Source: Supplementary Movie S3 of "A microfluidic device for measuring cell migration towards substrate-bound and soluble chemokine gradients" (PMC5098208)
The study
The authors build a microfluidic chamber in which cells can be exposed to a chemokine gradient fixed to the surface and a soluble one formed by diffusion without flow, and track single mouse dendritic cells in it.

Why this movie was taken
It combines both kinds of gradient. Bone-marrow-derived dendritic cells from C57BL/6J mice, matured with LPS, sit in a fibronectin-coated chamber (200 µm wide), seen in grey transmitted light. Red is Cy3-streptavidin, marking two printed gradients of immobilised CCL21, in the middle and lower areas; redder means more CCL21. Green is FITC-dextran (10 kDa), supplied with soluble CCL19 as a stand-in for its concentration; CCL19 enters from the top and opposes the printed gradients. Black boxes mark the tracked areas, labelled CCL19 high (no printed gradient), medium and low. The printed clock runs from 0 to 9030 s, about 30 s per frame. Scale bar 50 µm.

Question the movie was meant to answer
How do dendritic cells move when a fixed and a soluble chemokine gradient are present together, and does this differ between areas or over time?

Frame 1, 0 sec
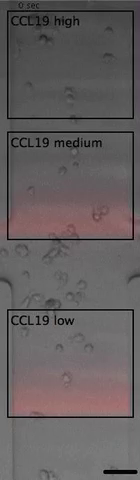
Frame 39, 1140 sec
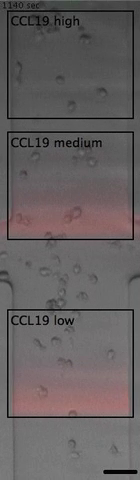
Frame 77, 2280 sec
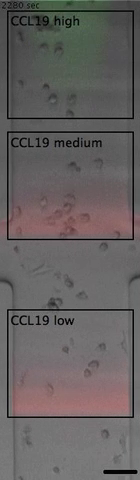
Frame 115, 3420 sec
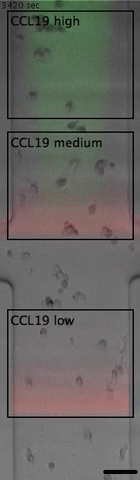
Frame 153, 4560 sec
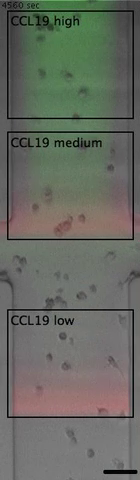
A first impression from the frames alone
Cells reverse off bound CCL21 before dextran visibly reaches them. At about 2280-2310 s many cells sit in the CCL21-rich end. By 2580-2820 s several are 40-50 µm nearer the inlet on the weak ramp, while visible dextran is still largely confined to the high area. Inference: CCL19, a compact protein, may diffuse ahead of a 10 kDa dextran coil; cells may sense it below the display threshold; or the CCL21 response may adapt by itself after about 20 min. The last option would mean haptotaxis is self-limiting.

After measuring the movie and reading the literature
Cells turn before the dye shows
About 4 of some 11 immune cells crawl off a printed chemokine ramp before the green tracer is visible there, but the movie's display hides low tracer levels, and similar single-cell reversals happen before any tracer is displayed at all.

Two tests that would settle the cause, raw FITC at each cell and the same chamber without CCL19, cannot be run from this clipped movie. The cause of the turn is therefore untested.

What is seen is one event. At frame 80 roughly 11 cells lie on the middle-area CCL21 ramp. About four of them, partly touching, go from rows ~195-217 to row ~178 by frames 92-94, about 40-50 µm in six to seven minutes. The rest, including a cluster at the richest end, do not. Most of this is by-eye tracking; the automatic trackers confirmed one cell, at 31 µm.

Displayed green reaches rows 200-210 only at frames 102-103, so the turn precedes visible dextran by about ten minutes. But before onset green in the upper rows is exactly zero, with no variance: the overlay is clipped, and its absence does not show absence of CCL19.

Reversals also occur without CCL19. Two clear and one probable cell make 35-60 µm excursions before any displayed green, and the CCL21-only panel of Movie S1 has 14 excursions away from CCL21 and 18 toward. The tracked count in the event window, two up and one down, does not differ from two and none before green. This removes the need for a special mechanism.

CCL19 may nevertheless contribute. Supplementary Figure S5 shows tenths of a µg/ml with a slope at 200-400 µm by 10-15 minutes; the turn begins 15-16 minutes after first green. Figure 5c shows medium-area directionality in the first 33 minutes already toward CCL19 on the CCL21 side, about 0.26 at 127 µm. A weakly constrained diffusion fit gives 7-30 nM, near the KD quoted. From frame 78 on, the middle area has 10 up and 1 down excursions against 5 and 11 in the low area. Against it, frames 50-77, with CCL19 already entering, went three down and none up.

Self-limiting haptotaxis is unlikely: reversals start by frame 9, and low-area excursions stay mostly toward CCL21, 15 to 5. It is not excluded. Fluid pulses at frames 75/76 and 83/84 move cells of the weak half for one frame and spare the rich half, so they do not explain a gradual turn. CCL19 outrunning dextran is possible in principle but expected to be small.

Nearest opened paper: the source itself, which plots the override and its early sign. What remains is the minute-scale timing of one clump, which this overlay cannot interpret.

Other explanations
1. Ordinary movement or cell-cell clumping alone: about 35% (included above). For: pre-green reversals and 14/32 away in S1 (binomial p=0.60, so my tracker does not even detect net haptotaxis there). Against: about 4 cells turn together.
2. CCL19 outruns dextran as a material contributor: about 8%. For: radius 1.7±0.4 versus 2.3 nm. Against: authors expect very similar profiles; in collagen labelled CCL19 formed shorter gradients than dextran (different matrix). Untested here.
3. Self-limiting CCL21 response after about 20 min: about 3%. Against: reversals already at f9 and f31 (4-15 min on the clock; cells had been in the chamber about 30 min before the CCL19 gradient started, a check, so time on CCL21 is not exactly known); a rich-end cluster stays; low-area excursions remain toward CCL21, 5 up/15 down overall. Not excluded, because no CCL19-free copy of this chamber exists.
4. Fluid pulse as driver: about 4%. Pulses of loosely attached cells (inference) fall inside the window at f83/84, which the first reader named as a refuter; but they last one frame, spare the rich half, and the turn is gradual.
5. Drift or splice: under 1%.

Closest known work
PMC5098208 (source, opened): nearest. Same override of bound CCL21 by soluble CCL19, and an early positive directionality in Fig. 5c; uses 33-min bins. Left as new: only the minute-scale timing of one clump, which the clipped overlay cannot interpret.
PMC9395945 (opened, passages): BM-DCs persist in stable microfluidic CCL19 gradients, 50 nM working solution; no bound CCL21.
PMC9234131 (opened, passages): labelled CCL19/CCL21 versus 10 kDa dextran in 3D collagen; dextran a poor surrogate; opposite sign to CCL19 outrunning it.
PMC3064588 and PMC5145889: search openings only, not opened; T cells in superimposed CCL19/CCL21 fields, and CCL19 more potent than CCL21 in human DC 3D chemotaxis.

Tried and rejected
Dense blob tracker: about 130 detections per frame, too noisy, table not used; the tracker in a check still finds about 119 per frame, also more than the visible cells, so its counts are a low-recall index. It finds the f9 reversal but misses both f31 reversals seen by eye. Template tracking: slipped in the clump and lost one pre-green cell. Averaging to recover weak green: impossible, clipped. Diffusion fit: threshold at edge of range, quoted only as a range. S1 kymograph: saturated. First excursion count: no output. S1 away/toward 14/18 does not differ from even, so it shows that reversals occur, not how strong haptotaxis is.

